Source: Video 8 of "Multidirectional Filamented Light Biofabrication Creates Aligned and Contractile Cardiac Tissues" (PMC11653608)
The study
The authors project filamented light into a gelatin-based (GelMA) hydrogel loaded with heart cells. The light pattern is meant to form microfilaments and microchannels in the gel. They vary the direction of the light and examine cell arrangement, contraction and calcium signals in the resulting tissues.

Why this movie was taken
It is the calcium recording of a layered tissue, made by projecting light in two layers at 90° to each other; a companion movie shows a tissue made with a single light direction. The cells are human cardiomyocytes derived from induced pluripotent stem cells, used at 45 million per mL in GelMA/Matrigel. Layered tissues were designed as about 2 × 2 mm and 0.5 mm thick. One greyscale panel shows the tissue on a dark background; brightness is taken to report the calcium signal. The indicator, any image processing, frame interval, scale and whether the tissue was electrically stimulated are not known here.

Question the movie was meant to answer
Does the calcium signal change over time in this tissue, and if so where, and with what spatial pattern and timing between regions?

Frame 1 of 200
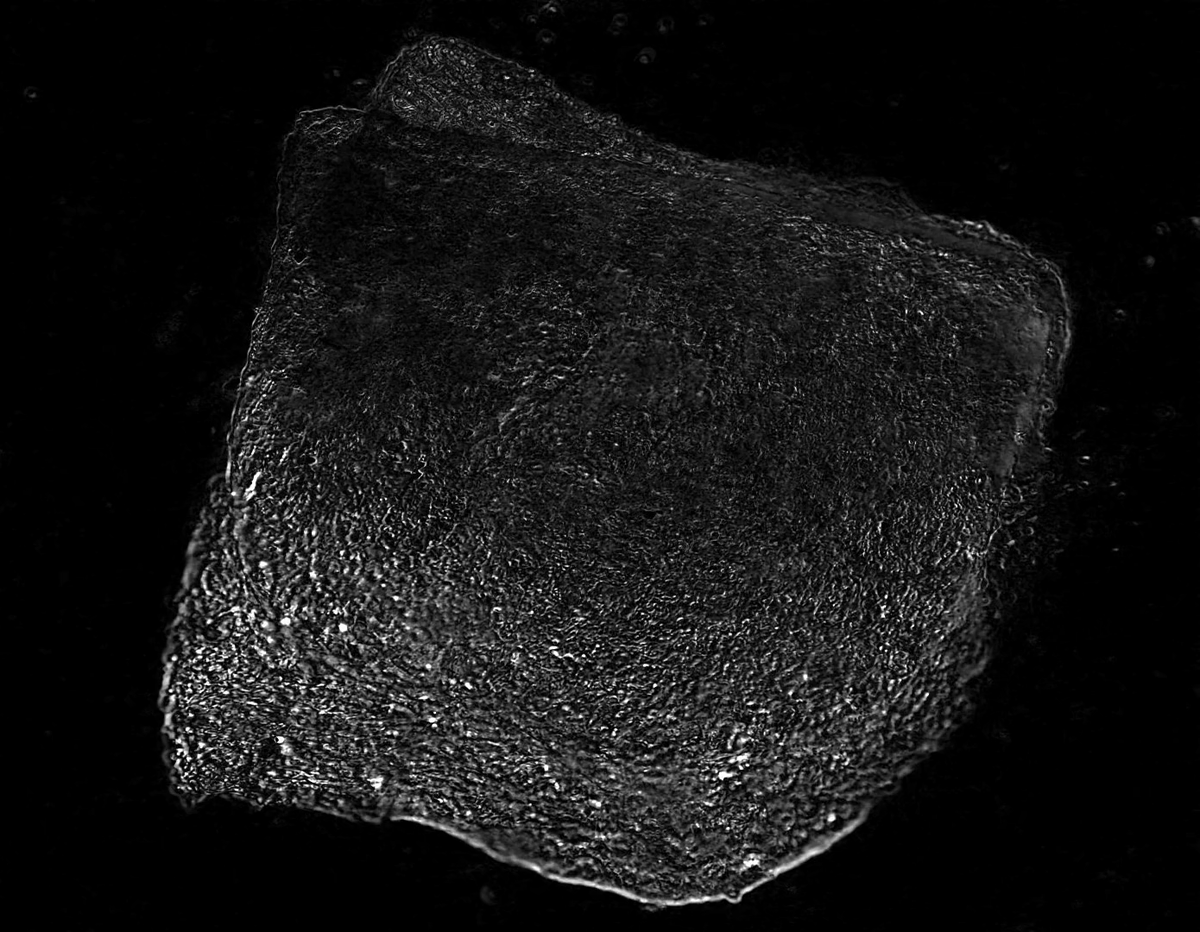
The tissue is a small slab of human iPSC-derived cardiomyocytes packed into a GelMA/Matrigel gel, whose light-patterned microfilaments and channels were laid down in two layers at right angles to guide how the cells elongate and connect. In cardiomyocytes generally, a depolarisation opens L-type calcium channels, the entering calcium triggers ryanodine receptors to release more from the sarcoplasmic reticulum, and the cytosolic rise drives contraction before SERCA and the sodium-calcium exchanger clear it. Gap junctions pass the depolarisation between neighbours, so a well-coupled tissue should brighten almost together or as a travelling wave, while poorly coupled regions would fire out of step. The recording tests which of these this crossed architecture supports.

Signal is stronger in the lower third and along the lower margin than in the dim upper half, and no crossed grid shows at this scale. Each point seems to be displayed relative to its own darkest level, so brightness reports departure from a minimum, through calcium or movement, and not resting fluorescence. The fine, wavy mesh may therefore be partly an imprint of displaced cells and is a poor guide to their alignment. One frame cannot give the beating phase, and I do not treat it as diastole.

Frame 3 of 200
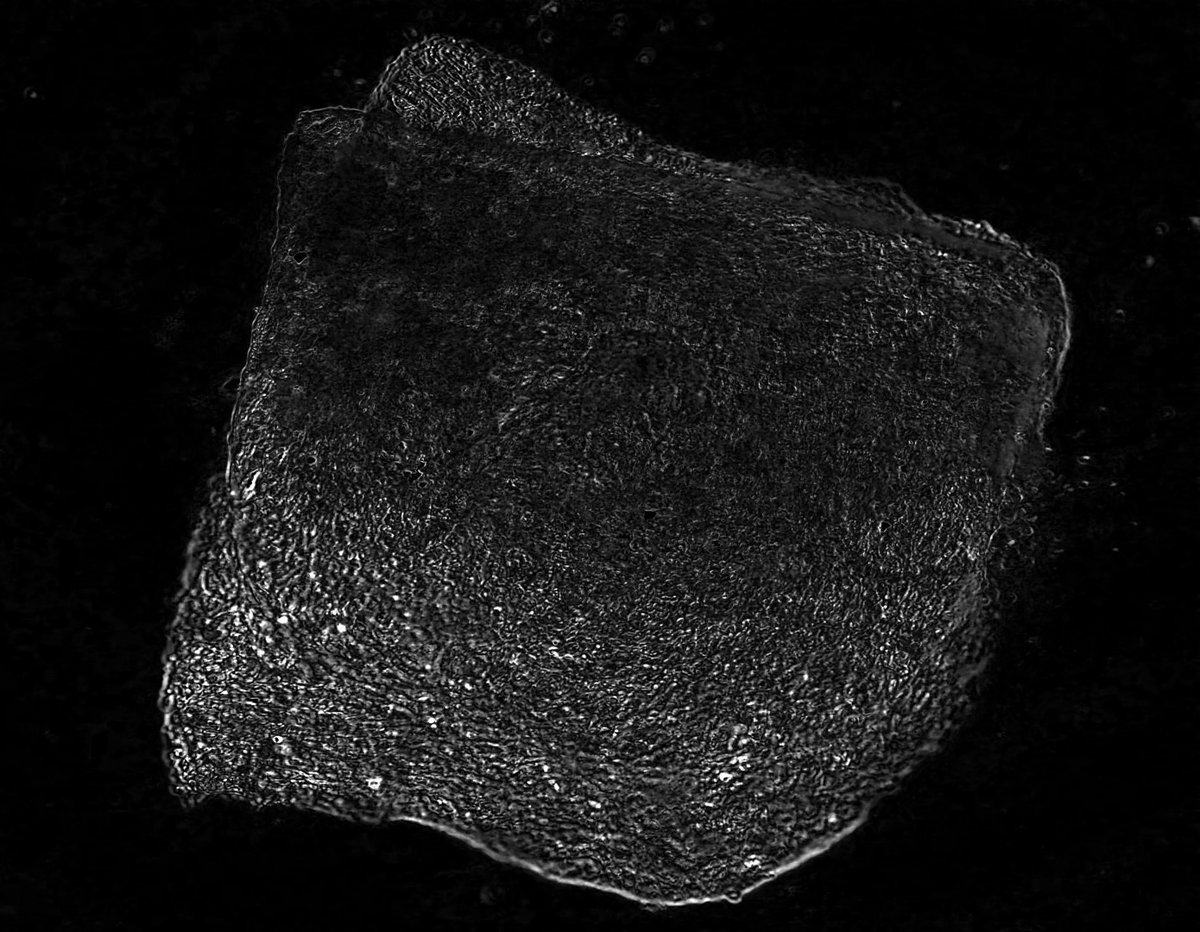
The tissue is probably late in a beat that began before the recording, because its signal falls slightly while its cells just begin to lengthen. Diffuse signal drops by roughly an eighth in the smooth patches of the lower tissue and in the strip inside the upper-right margin. Landmark cells at the lower left and lower right move apart by about two pixels each, about half a percent of the distance between them. No brightening front crosses the slab, so nothing new is firing.

Falling calcium with the first easing of the cells fits SERCA and the sodium-calcium exchanger lowering cytosolic calcium as crossbridges begin to detach. The displacement is close to what can be resolved, so two frames alone cannot exclude a small focus change. The fine texture also becomes crisper, most noticeably in the small lobe at the upper edge, but without a matching regional rise I do not count that as local firing.

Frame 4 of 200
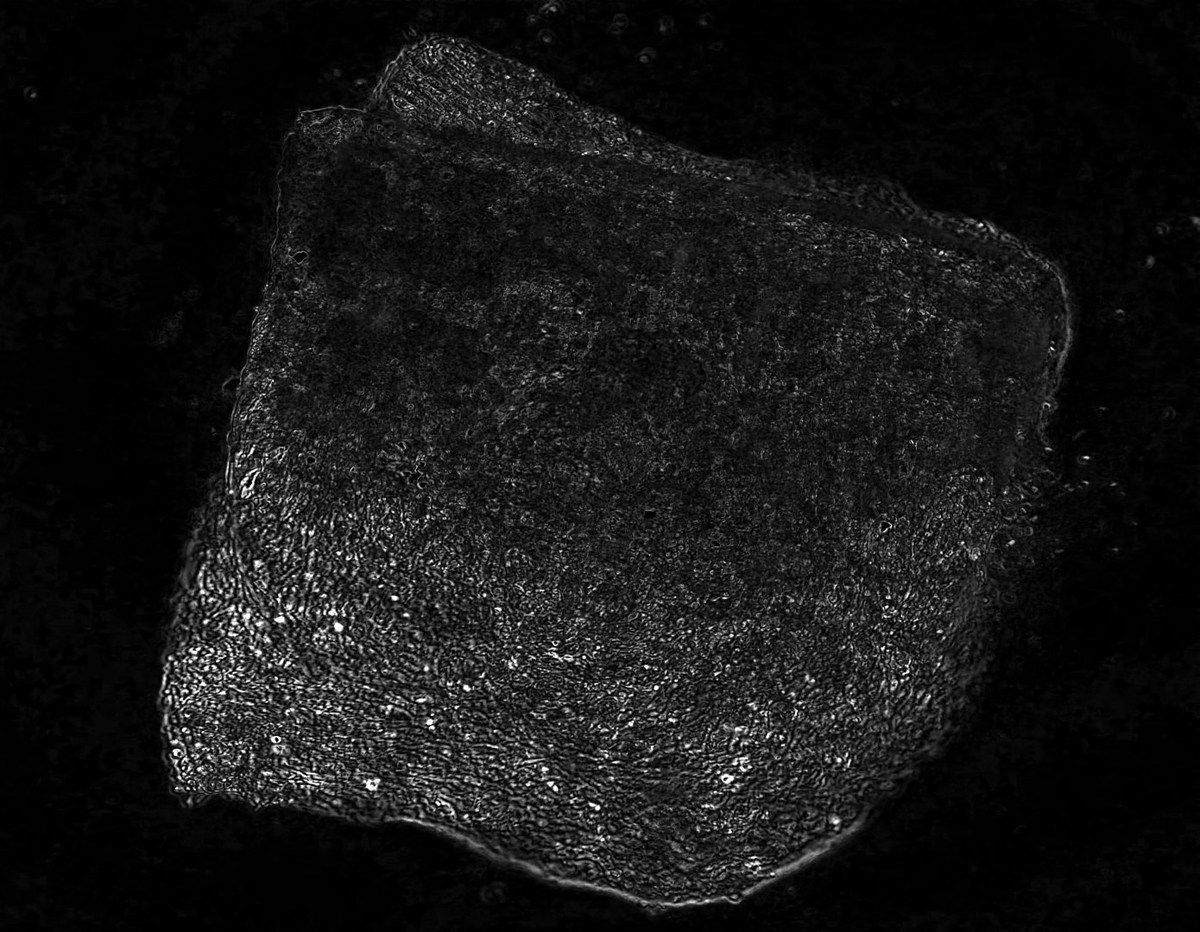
The cardiomyocytes are relaxing: calcium signal falls across the slab in this one step while the cells lengthen. Diffuse signal drops by about a fifth in the smooth patches of the lower tissue and by more than a third in the strip inside the upper-right margin, where the bright contour also weakens. No region brightens as a front, so this is the end of a beat and not a new activation.

Landmark cells at the lower left shift left and those at the lower right shift right, adding about 1.5 percent to the distance between them. Cells on opposite flanks moving apart together fits lengthening better than a sideways drift, though a change of focus could add to it. Falling signal with lengthening is what clearance by SERCA and the sodium-calcium exchanger, followed by crossbridge detachment, should produce. Fine texture sharpens in parts of the upper half as the cells move, so I rely on the smooth patches for the calcium reading. If this is relaxation, the same landmarks should draw back together at the next beat.

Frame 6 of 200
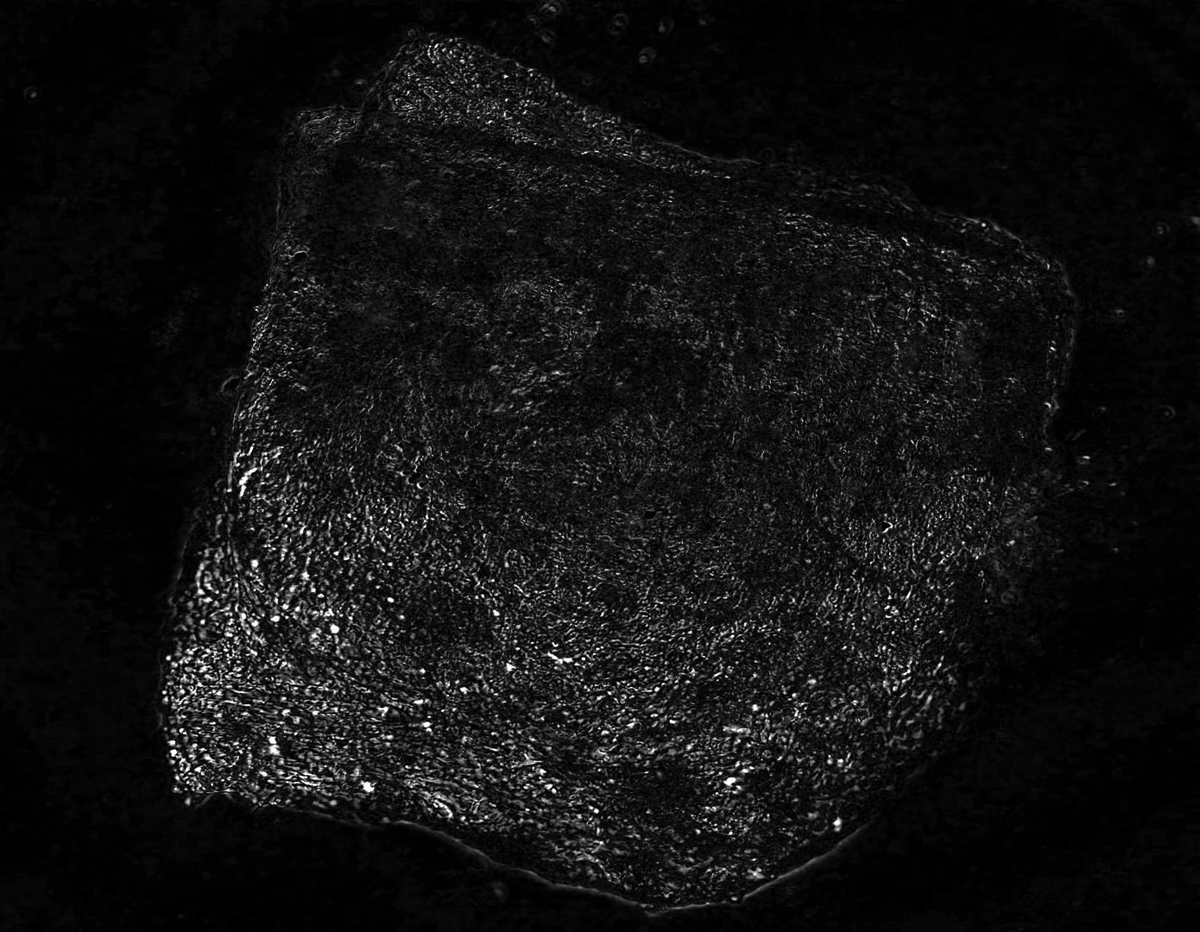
The tissue finishes relaxing from a contraction that began before the recording. Landmark cells in the lower left move further outward, those in the lower right drift slightly right and down, and the upper-right edge also eases outward. The lower landmarks separate by about another one percent, making about three percent since the first frame, too much to dismiss as flicker. Lengthening would follow as SERCA and the sodium-calcium exchanger clear calcium and crossbridges detach.

The calcium signal agrees. In the lower tissue two smooth patches lose about half their brightness and turn dark, and the strip inside the upper-right margin falls by about two thirds. Bright points persist and fine texture strengthens in parts of the upper half, probably because the extended cells now sit at different positions, so the diffuse fall is the safer evidence. The outline dims too, and some loss of focus could contribute. No activation wave is visible.

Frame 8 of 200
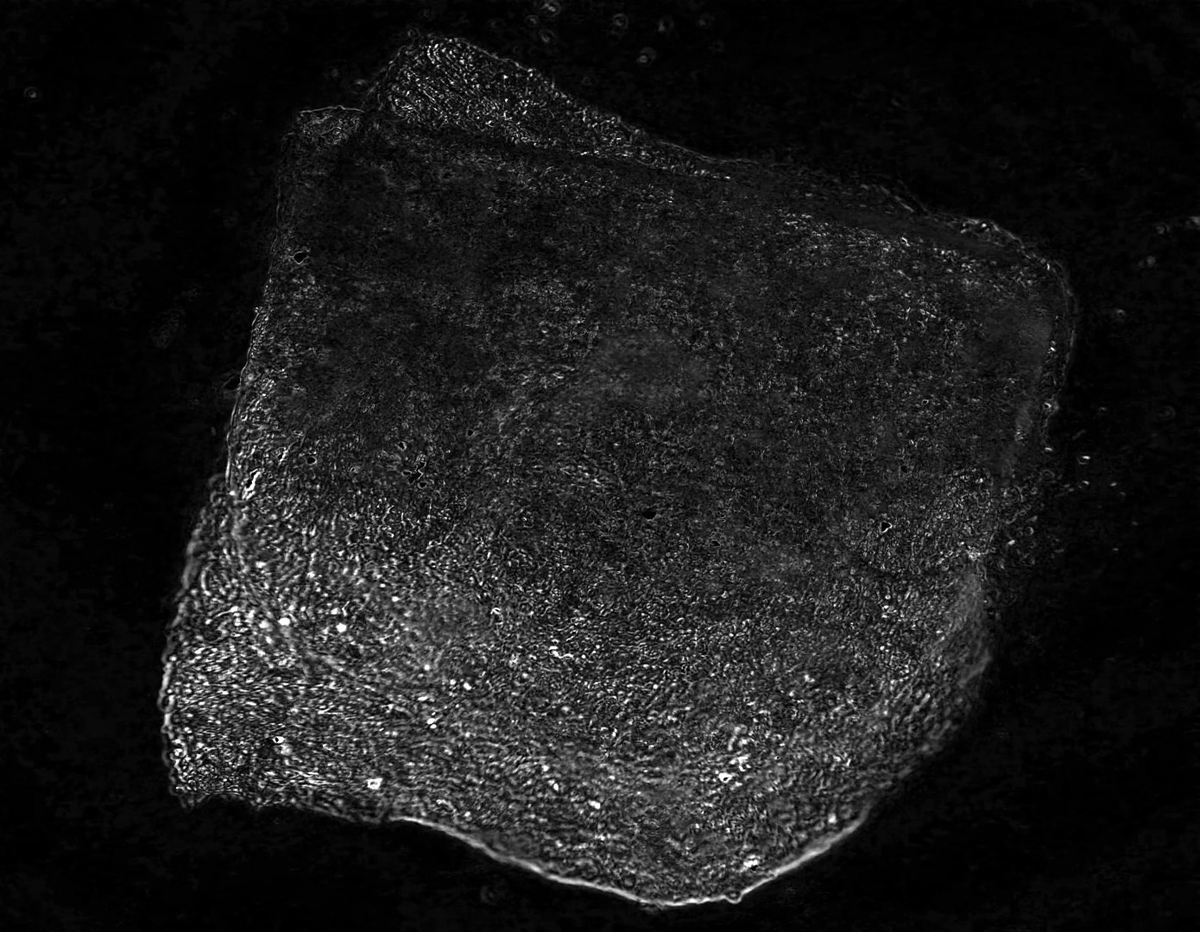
The cardiomyocytes now appear to fire: calcium signal rises over much of the slab in a single frame step, after almost no change in the step before. Diffuse signal appears between the bright points, filling the two dark patches in the lower tissue and spreading along the lower-right flank, with weaker patches in the centre and near the right margin. This fits L-type entry and ryanodine-receptor release in many cells at once. No front is resolved, so regional delays, if any, are shorter than one frame or hidden by uneven signal.

The tissue also begins to shorten. Lower-left landmarks move inward, lower-right ones move back up and left, and the lower margin rises, reversing the earlier spread as predicted and supporting the relaxation reading. Together, rising signal and shortening make excitation-contraction coupling more likely than refocusing alone. However, bright spots turning ring-like suggest that motion, focus or background subtraction shapes the fine texture, so the diffuse rise is the safer calcium evidence.

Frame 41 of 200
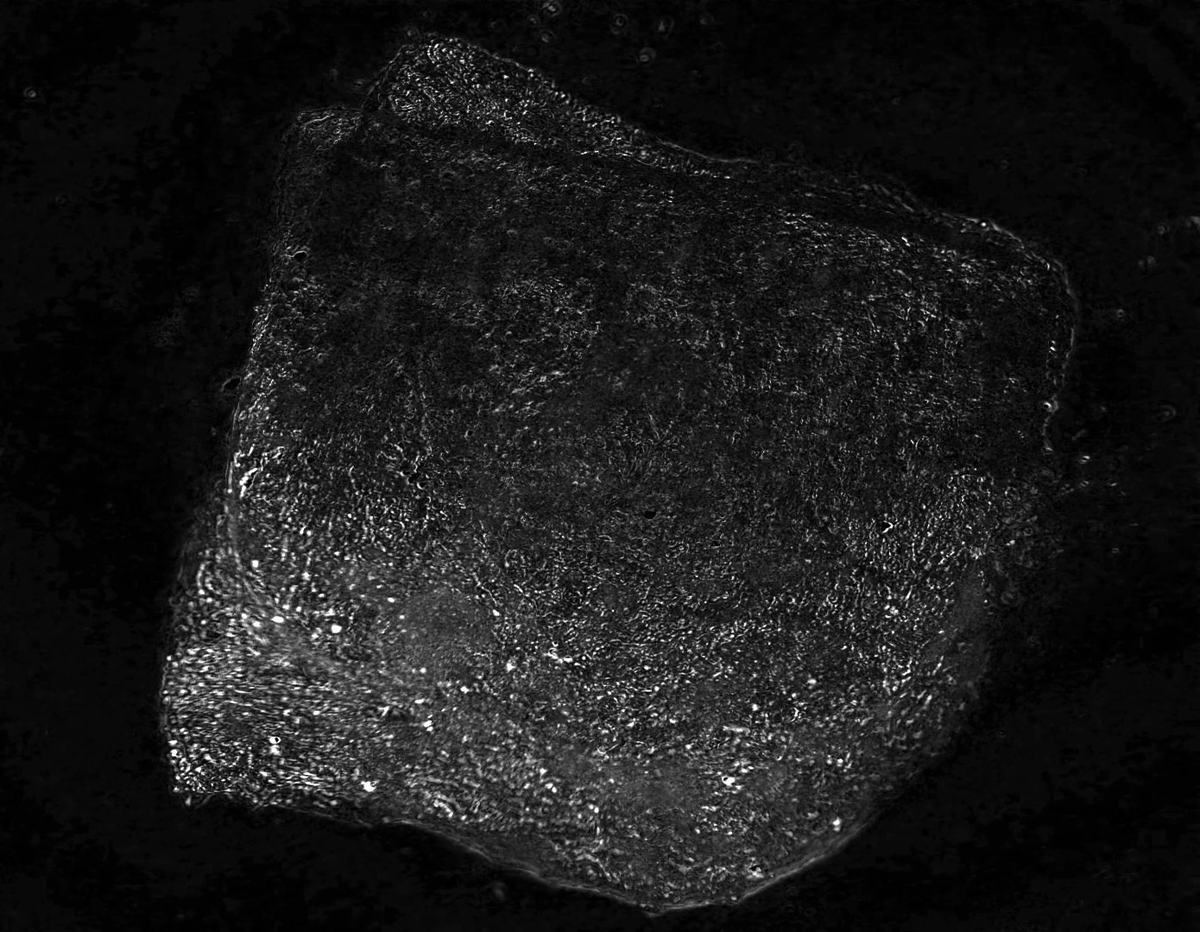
The tissue is beating rhythmically, and this frame catches its calcium rise before most of the contraction. Diffuse signal has returned across the lower tissue, filling the same two dark patches, while landmark cells and the lower margin remain close to their relaxed, outward positions. At frame 8, signal and shortening coincided; seeing the rise with little shortening makes motion or refocusing a poor explanation and strengthens the case for a true calcium transient.

Within the latest cycle, lasting roughly seven frames, the diffuse signal begins to fall while the tissue is still shortened, and cells lengthen over the next two or three frames. This lag fits crossbridges outlasting calcium clearance, although frame-by-frame brightness scaling could exaggerate the early decay.

The centre and right flank have already risen to between half and two thirds of their full height, against about three quarters in the lower tissue, and the upper half responds more weakly. Only the strip inside the upper-right margin is still near rest. Frames 14 and 34 catch earlier moments, with the lower tissue rising while the upper half and margin have barely begun. The lower tissue probably activates first, with the centre following by a fraction of a frame.

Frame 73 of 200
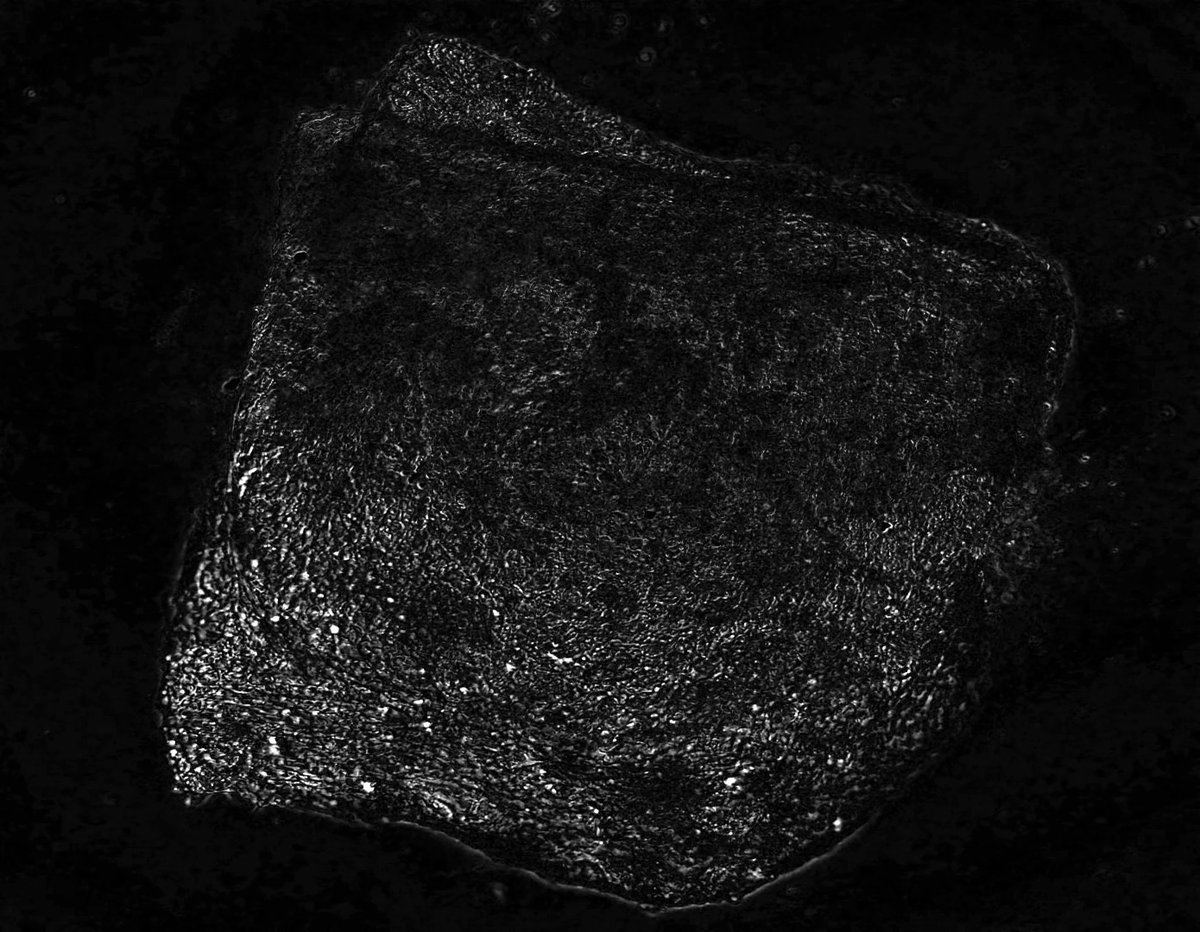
The tissue has completed another beat and is back in diastole, with its lower patches dark and its landmark cells outward, much as they were just before the beat. Calcium rose first in the lower tissue, within one frame and before most of the shortening. The slab then shortened over the next frame, held briefly, and lengthened over about two frames as the diffuse signal faded. This fast rise and slower decline fits triggered calcium release followed by SERCA and exchanger clearance.

The centre and upper half were already partly up when the lower tissue rose, at about half and a third of their full response. The upper-right margin brightened one frame later and then declined alongside the lower signal. Its lateness supports a lower-first order, but this strip reaches full brightness only when the tissue is shortened. Delayed conduction through gap junctions and bunching or refocusing of the edge therefore both remain possible.

Rises near frames 8, 35, 41 and 67 fit a steady interval of roughly six to seven frames, and the shortening shows no rundown. Either pacemaking cells or external stimulation could set this rhythm.

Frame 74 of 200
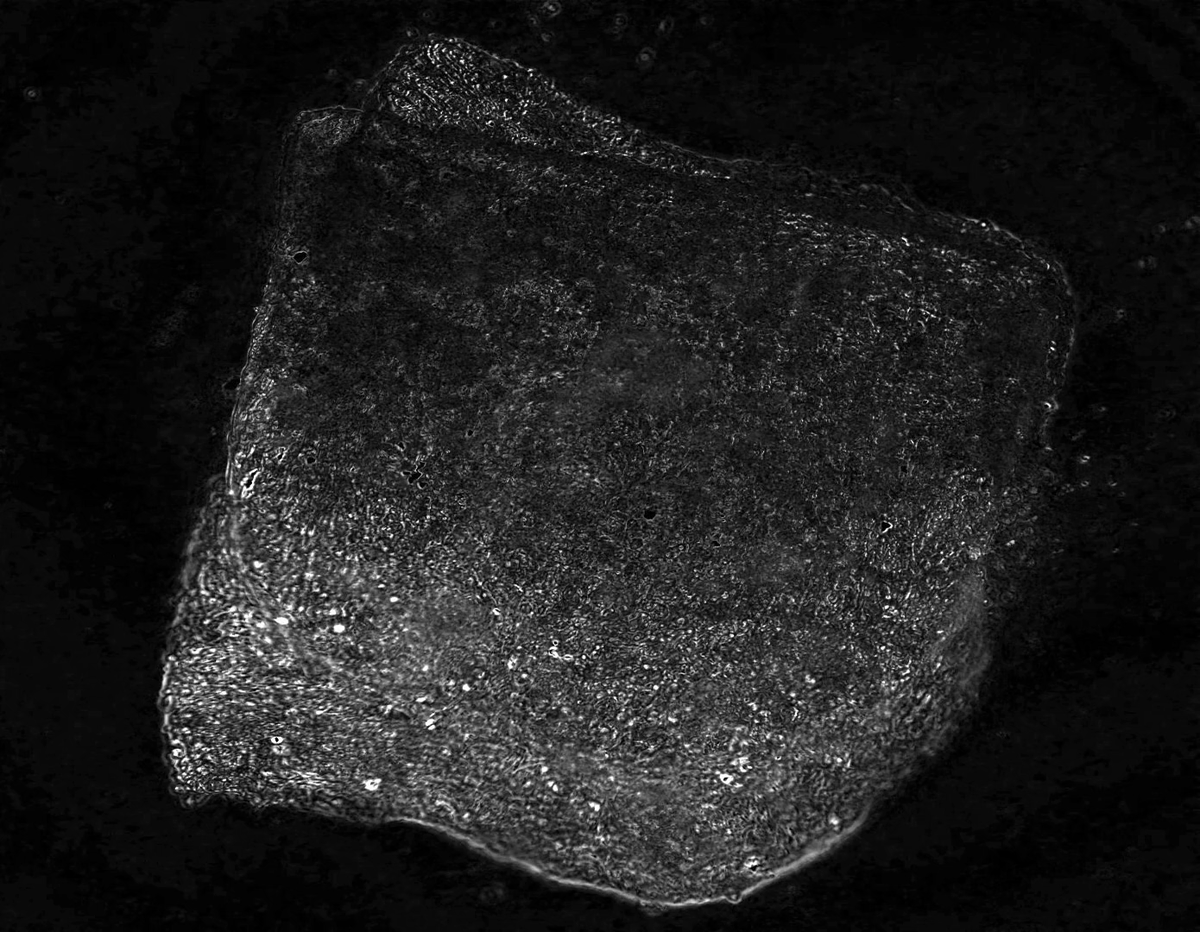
The tissue fires again, about seven frames after the rise near frame 67, so the rhythm is holding. Diffuse calcium signal jumps within one frame across the lower tissue, refilling its dark patches and reaching the lower-right flank and centre, as expected if L-type entry triggers release from the sarcoplasmic reticulum in many cells together.

Shortening is about half complete: landmark cells on the lower left move inward, those on the lower right shift up and left, and the lower margin lifts slightly. The frame therefore catches a later phase than frame 41, and the calcium-to-shortening lag is less than one frame.

The upper half brightens too, though from a lower level and by a smaller amount, so it takes part in the beat. The strip inside the right margin is the exception: it has begun to glow but is well below its usual maximum while the lower tissue is at its peak. That supports late activation or late movement of the margin, and no moving front is resolved. Small dark spots stand out against the glow; they may be gaps or non-responding cells, but processing could exaggerate them.

